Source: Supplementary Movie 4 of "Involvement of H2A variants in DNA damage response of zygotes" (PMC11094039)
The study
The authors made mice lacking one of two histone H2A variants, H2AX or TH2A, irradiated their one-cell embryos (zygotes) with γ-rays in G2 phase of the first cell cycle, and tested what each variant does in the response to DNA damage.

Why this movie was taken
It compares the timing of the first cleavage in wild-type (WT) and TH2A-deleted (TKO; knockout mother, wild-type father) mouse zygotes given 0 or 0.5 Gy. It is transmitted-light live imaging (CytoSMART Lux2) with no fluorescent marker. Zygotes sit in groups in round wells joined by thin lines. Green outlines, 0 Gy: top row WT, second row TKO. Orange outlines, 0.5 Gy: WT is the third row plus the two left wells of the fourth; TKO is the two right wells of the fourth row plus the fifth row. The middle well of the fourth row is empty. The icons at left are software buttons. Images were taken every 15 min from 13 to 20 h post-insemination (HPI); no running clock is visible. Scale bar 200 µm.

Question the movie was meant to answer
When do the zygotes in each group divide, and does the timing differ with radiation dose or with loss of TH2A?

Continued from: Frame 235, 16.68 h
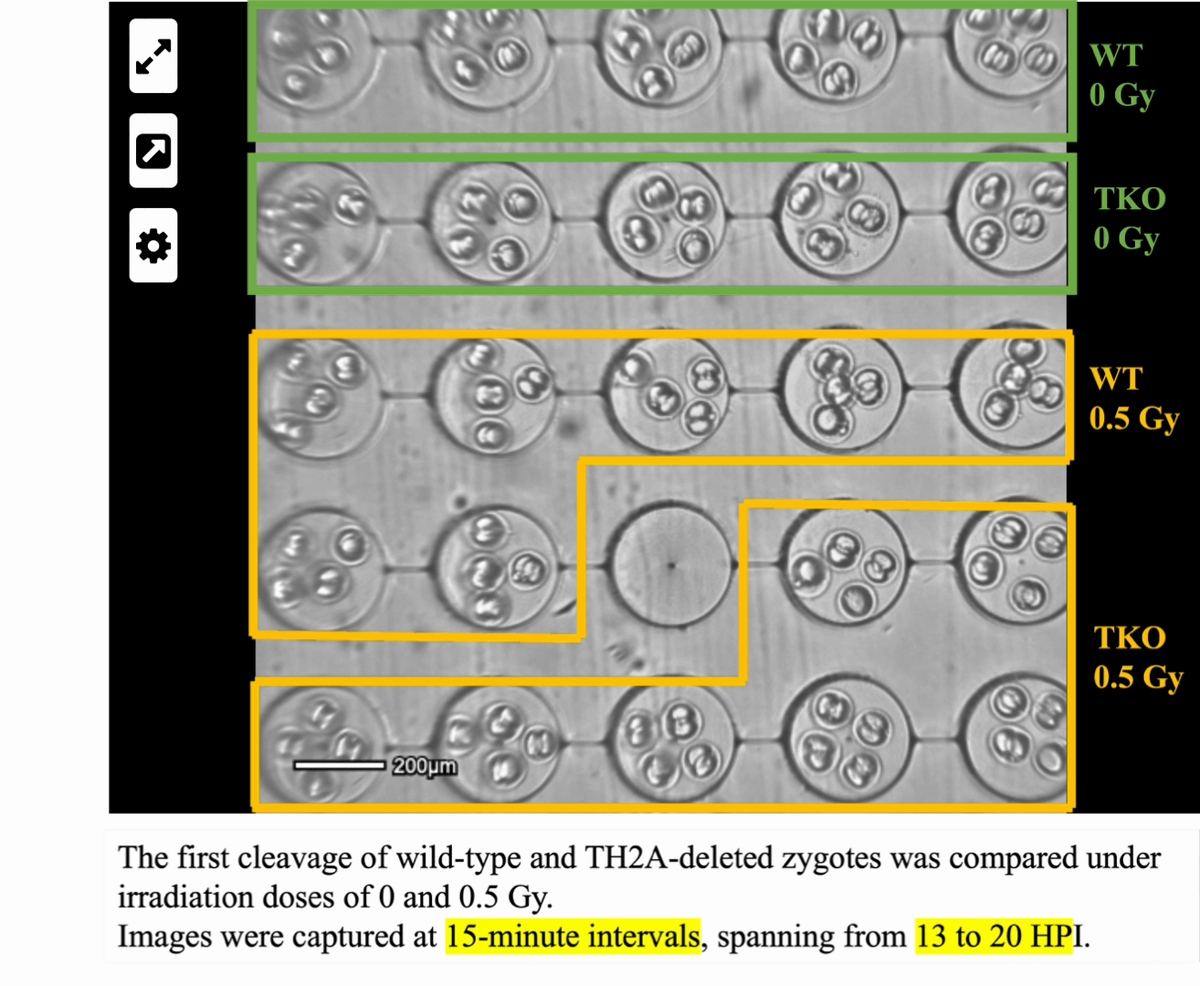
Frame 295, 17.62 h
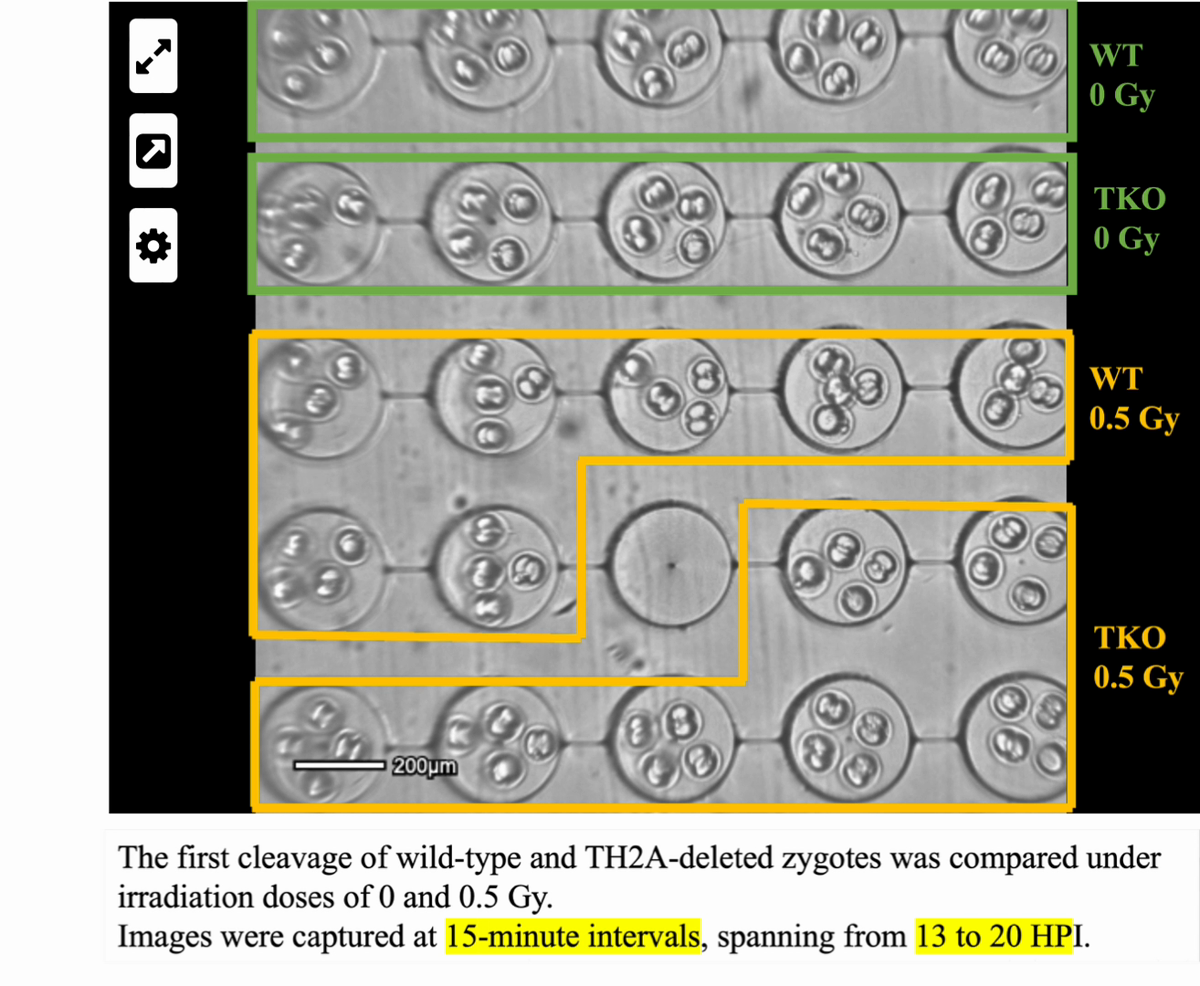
No zygote newly cleaves and no two-cell embryo divides again over these 56 minutes, during which three new images are captured. The embryos shift only slightly between images, so this stillness is real: the main first-cleavage wave is over at both doses and in both genotypes.

The new two-cell embryos should now be in their second cell cycle, known from other work to be long in mouse, with a prolonged G2 and the major activation of the embryonic genome. The irradiated pairs stay intact, so completing mitosis after 0.5 Gy brings no immediate collapse, although broken or missegregated chromosomes would be invisible here.

Three clearly single cells remain at 0.5 Gy: the bottom cell of the fourth upper WT well, the left cell of the fourth-row left TKO well and the lower right cell of the last bottom-row TKO well. No scorable unirradiated zygote is clearly undivided. Persistent checkpoint restraint could explain these cells, but so could failed or late fertilization, and three cells across two genotypes say nothing about TH2A.

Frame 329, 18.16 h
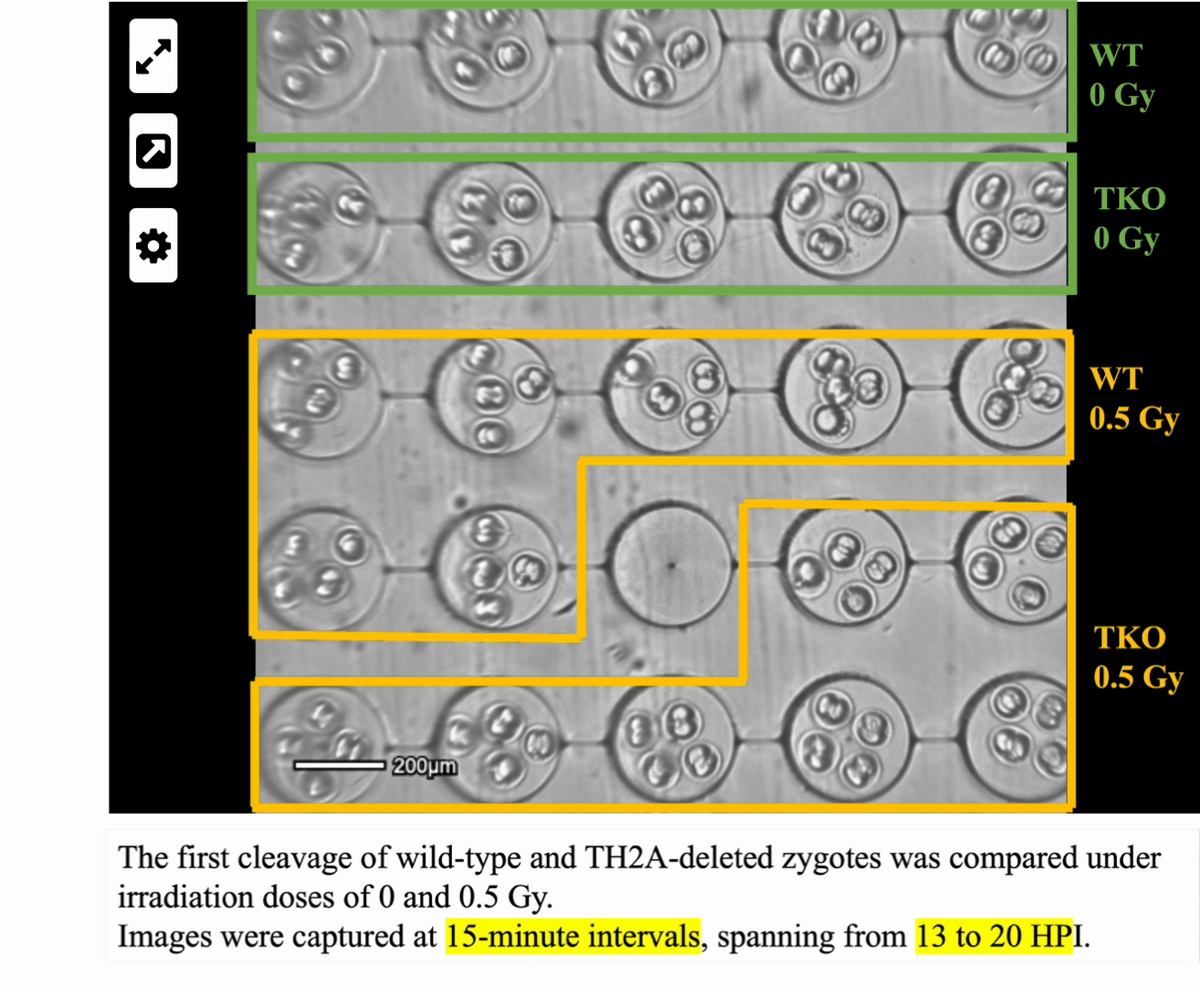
One irradiated TKO zygote cleaves very late, so at least some of the remaining single cells can still divide. The lower right cell of the bottom row's last well is single, with an unchanged outline, until the image of about 17.7 h; in the next, at about 17.9 h, it is elongated with a dividing line and stays that way. Anaphase and furrowing thus fit within one sampling interval, as in the earlier zygotes.

This division comes more than 3.5 h after the first unirradiated ones. Prolonged restraint of Cdk1 is one explanation, but slow mitosis or late fertilization could also account for it, and a single cell cannot show that losing TH2A lengthens the delay.

The other embryos stay in the same state, and no two-cell embryo divides again. The bottom cell of the fourth upper WT well and the left cell of the fourth-row left TKO well remain single.

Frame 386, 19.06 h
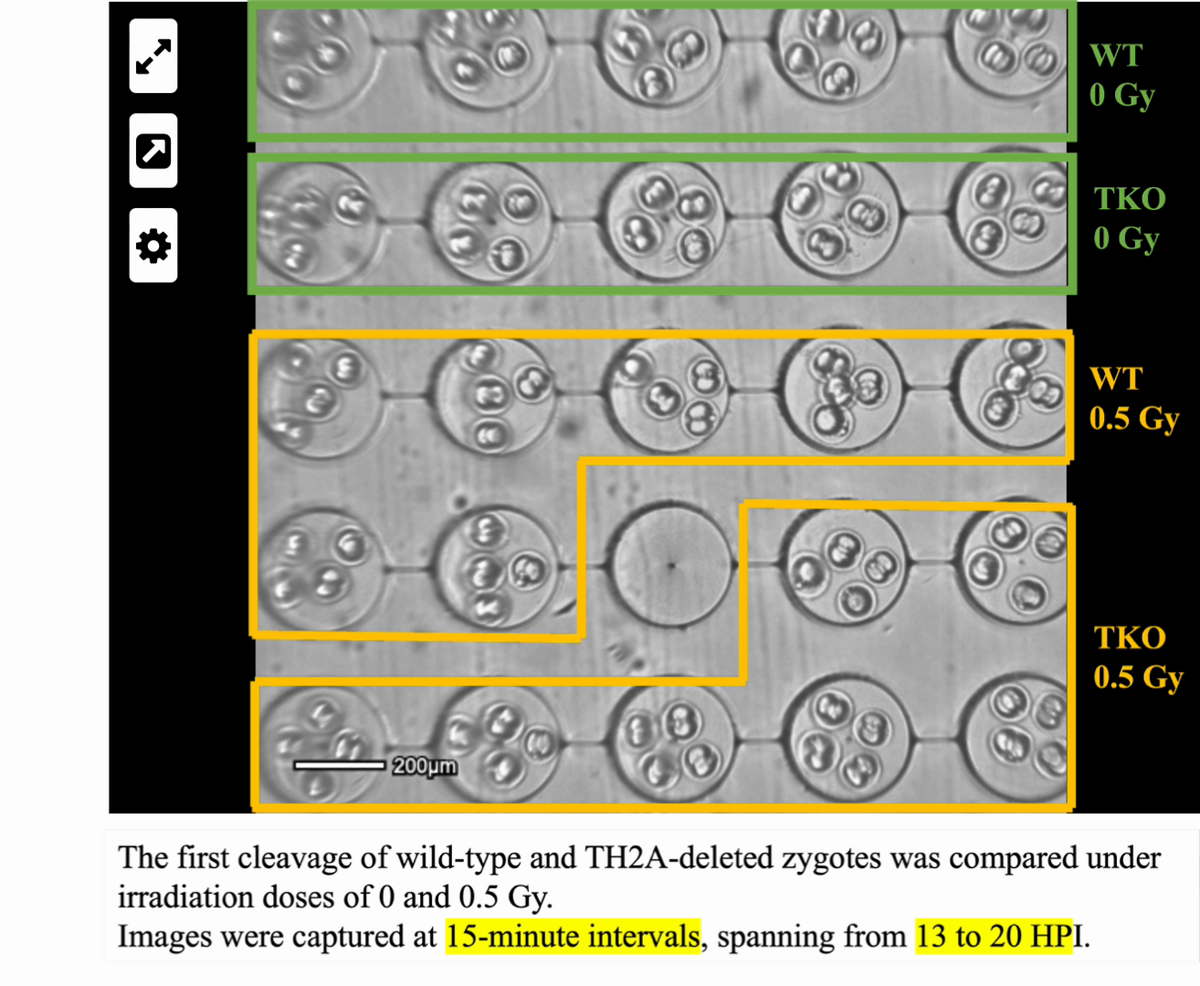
No zygote in any group visibly cleaves during these 54 minutes, and the pair formed late in the last irradiated TKO well stays two-celled. Three new images are captured in this time, so with nearly all cells divided at both doses and in both genotypes, the first-cleavage wave is probably over.

None of the two-cell embryos divides again, as expected from the long second cycle, and no irradiated pair visibly fragments or lyses, even 3–4 h after the first of them formed.

The remaining clearly single cells, both at 0.5 Gy, are the bottom cell of the fourth upper WT well and the left cell of the fourth-row left TKO well. The bottom cell of the latter well is ambiguous: it was creased at about 15.2 h and now looks round, as an end-on blastomere pair or a failed division might. Sustained checkpoint restraint could explain such cells, but so could failed fertilization. They give no evidence for a TH2A effect.

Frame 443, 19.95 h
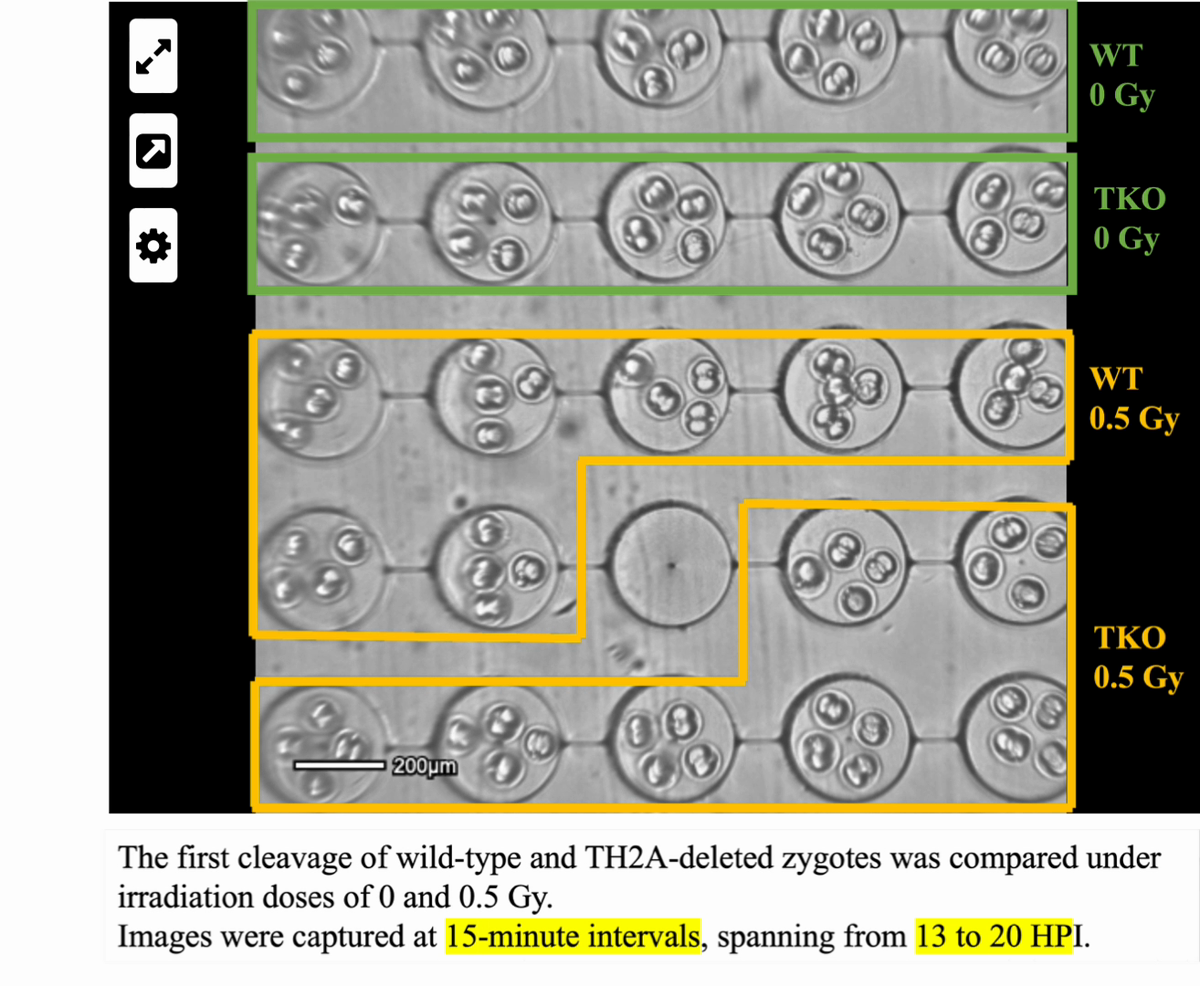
A very late irradiated WT zygote now cleaves, so a cell that looked arrested could still complete mitosis. The bottom cell of the fourth upper well at 0.5 Gy is round in the image before about 19.4 h; in the image of 19.4 h it is cut into two lobes, and it keeps that form to the end. The change fits within one sampling interval, as expected for actomyosin furrowing, and yields two lobes of similar size, although fragmentation of an unhealthy cell cannot be fully excluded.

This cell trails the first unirradiated divisions by over 5 h. Prolonged restraint of Cdk1 could explain that, as could slow mitosis or late fertilization. Together with the late TKO division near 17.9 h, it shows that stragglers occur in both genotypes, so a long tail is not specific to losing maternal TH2A. The left cell of the fourth-row left TKO well remains undivided, and its creased lower neighbour remains uncertain.

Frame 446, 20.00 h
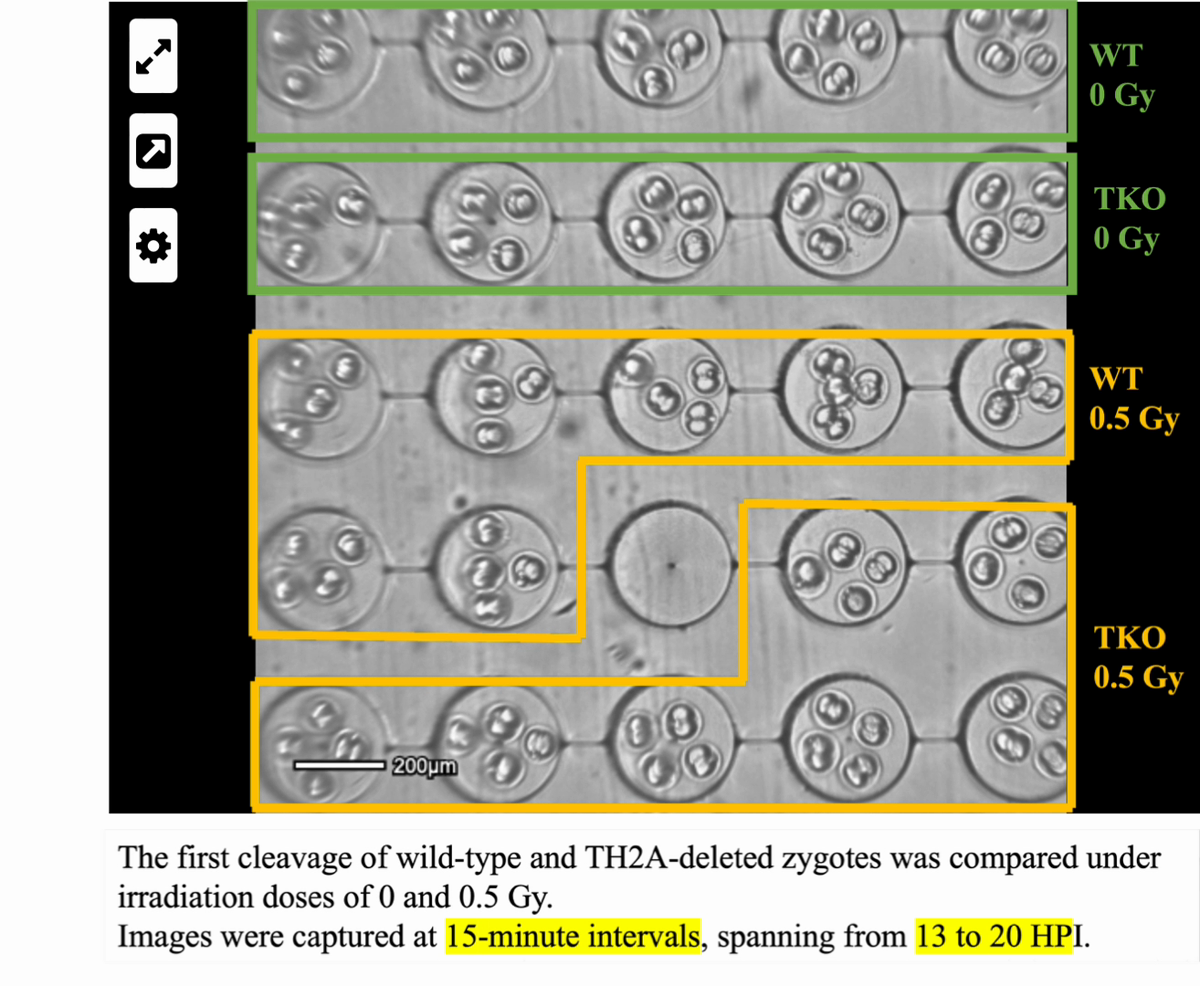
No embryo changes state over these last three minutes, which fall within one captured image, so the movie ends with almost all embryos two-celled in all four groups and nothing new learned about timing. The bottom cell of the fourth upper WT well at 0.5 Gy keeps its two lobes.

Only one zygote is clearly still single, the left cell of the fourth-row left TKO well at 0.5 Gy; its lower neighbour may be an end-on pair or a failed division. Every scorable unirradiated zygote, and every irradiated WT zygote, has apparently divided.

Across the movie, 0.5 Gy postponed first cleavage by about three-quarters of an hour in WT and about an hour in TKO, without preventing cleavage. In both doses cells tended to change shape, probably rounding for mitosis, about 75–90 minutes before they divided, so the lost time seems to fall before mitosis. A checkpoint restraining Cdk1 in G2 would explain this, and it seems able to act without maternal TH2A. Whether the damage was fully repaired before division cannot be seen here.

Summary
Mouse zygotes enter first mitosis when cyclin B–Cdk1 is activated. In other cells, DNA breaks activate ATM/ATR checkpoint kinases, which restrain Cdk1 and hold the cell in G2; mouse zygotes carrying oxidative sperm DNA damage also show ATM and Chk1 activation with G2/M arrest (PMC3769350). TKO zygotes should lack the egg's stored TH2A. At 13 h all four groups were single cells. Unirradiated zygotes of both genotypes began cleaving at about 14.2 h, most were paired blastomeres by 14.9 h, and all scorable ones had probably divided by 15.4 h. Irradiated WT zygotes began at about 14.9 h and irradiated TKO zygotes at about 15.15 h; both waves were nearly complete by 16.1 h. An irradiated TKO zygote divided near 17.9 h and an irradiated WT zygote near 19.4 h. By 20 h almost every embryo was two-celled, with none at a second cleavage. Damage thus imposed a temporary hold that lifted cell by cell. Pronuclei, checkpoint activity and breaks were not visible, so a G2 hold is inferred.

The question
The dose effect is clear. By eye-scoring of every zygote, half had divided by about 14.4–14.7 h at 0 Gy (19 WT, 20 TKO), by about 15.4 h in irradiated WT (28) and by about 15.6 h in irradiated TKO (28), a delay of roughly 45 minutes in WT and about an hour in TKO. The 14.92 h frame shows the contrast best. Without radiation the genotypes do not differ. Irradiated TKO zygotes run about one 15-minute interval behind irradiated WT, a difference these numbers cannot separate from chance, so the delay does not need maternal TH2A and is certainly not shortened without it. By contrast, in the companion movie of H2AX-deleted zygotes at 0.5 Gy, about half had divided by 14.9 h against about a fifth of their WT controls. Cropped or blurred cells, especially in unirradiated WT, and end-on divisions limit the precision.

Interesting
First, zygotes tended to change from an uneven or angular outline to a smooth round one 75–90 minutes before cleaving, at both doses and in both genotypes. This matches the 90–120 minute first mitosis reported elsewhere (PMC5575289), so rounding may mark mitotic entry. If so, the radiation delay was spent before mitosis, in G2, and mitosis itself was not much prolonged. Confidence is moderate, lower for irradiated WT, where the change was weaker; imaging labelled chromosomes and pronuclear breakdown would test it.

Second, several irradiated zygotes of both genotypes became oval, or notched from one side, one image before showing paired blastomeres. This probably marks anaphase elongation and uneven furrow closure, and could offer a label-free sign of mitotic exit. Imaging chromosomes and myosin every minute or two would test it.

Third, one irradiated zygote of each genotype divided 2–3 h or more after most of its group. They may carry more persistent breaks or have been fertilized late. Following γH2AX, Cdk1 activity and pronuclear breakdown in individual zygotes would distinguish these.

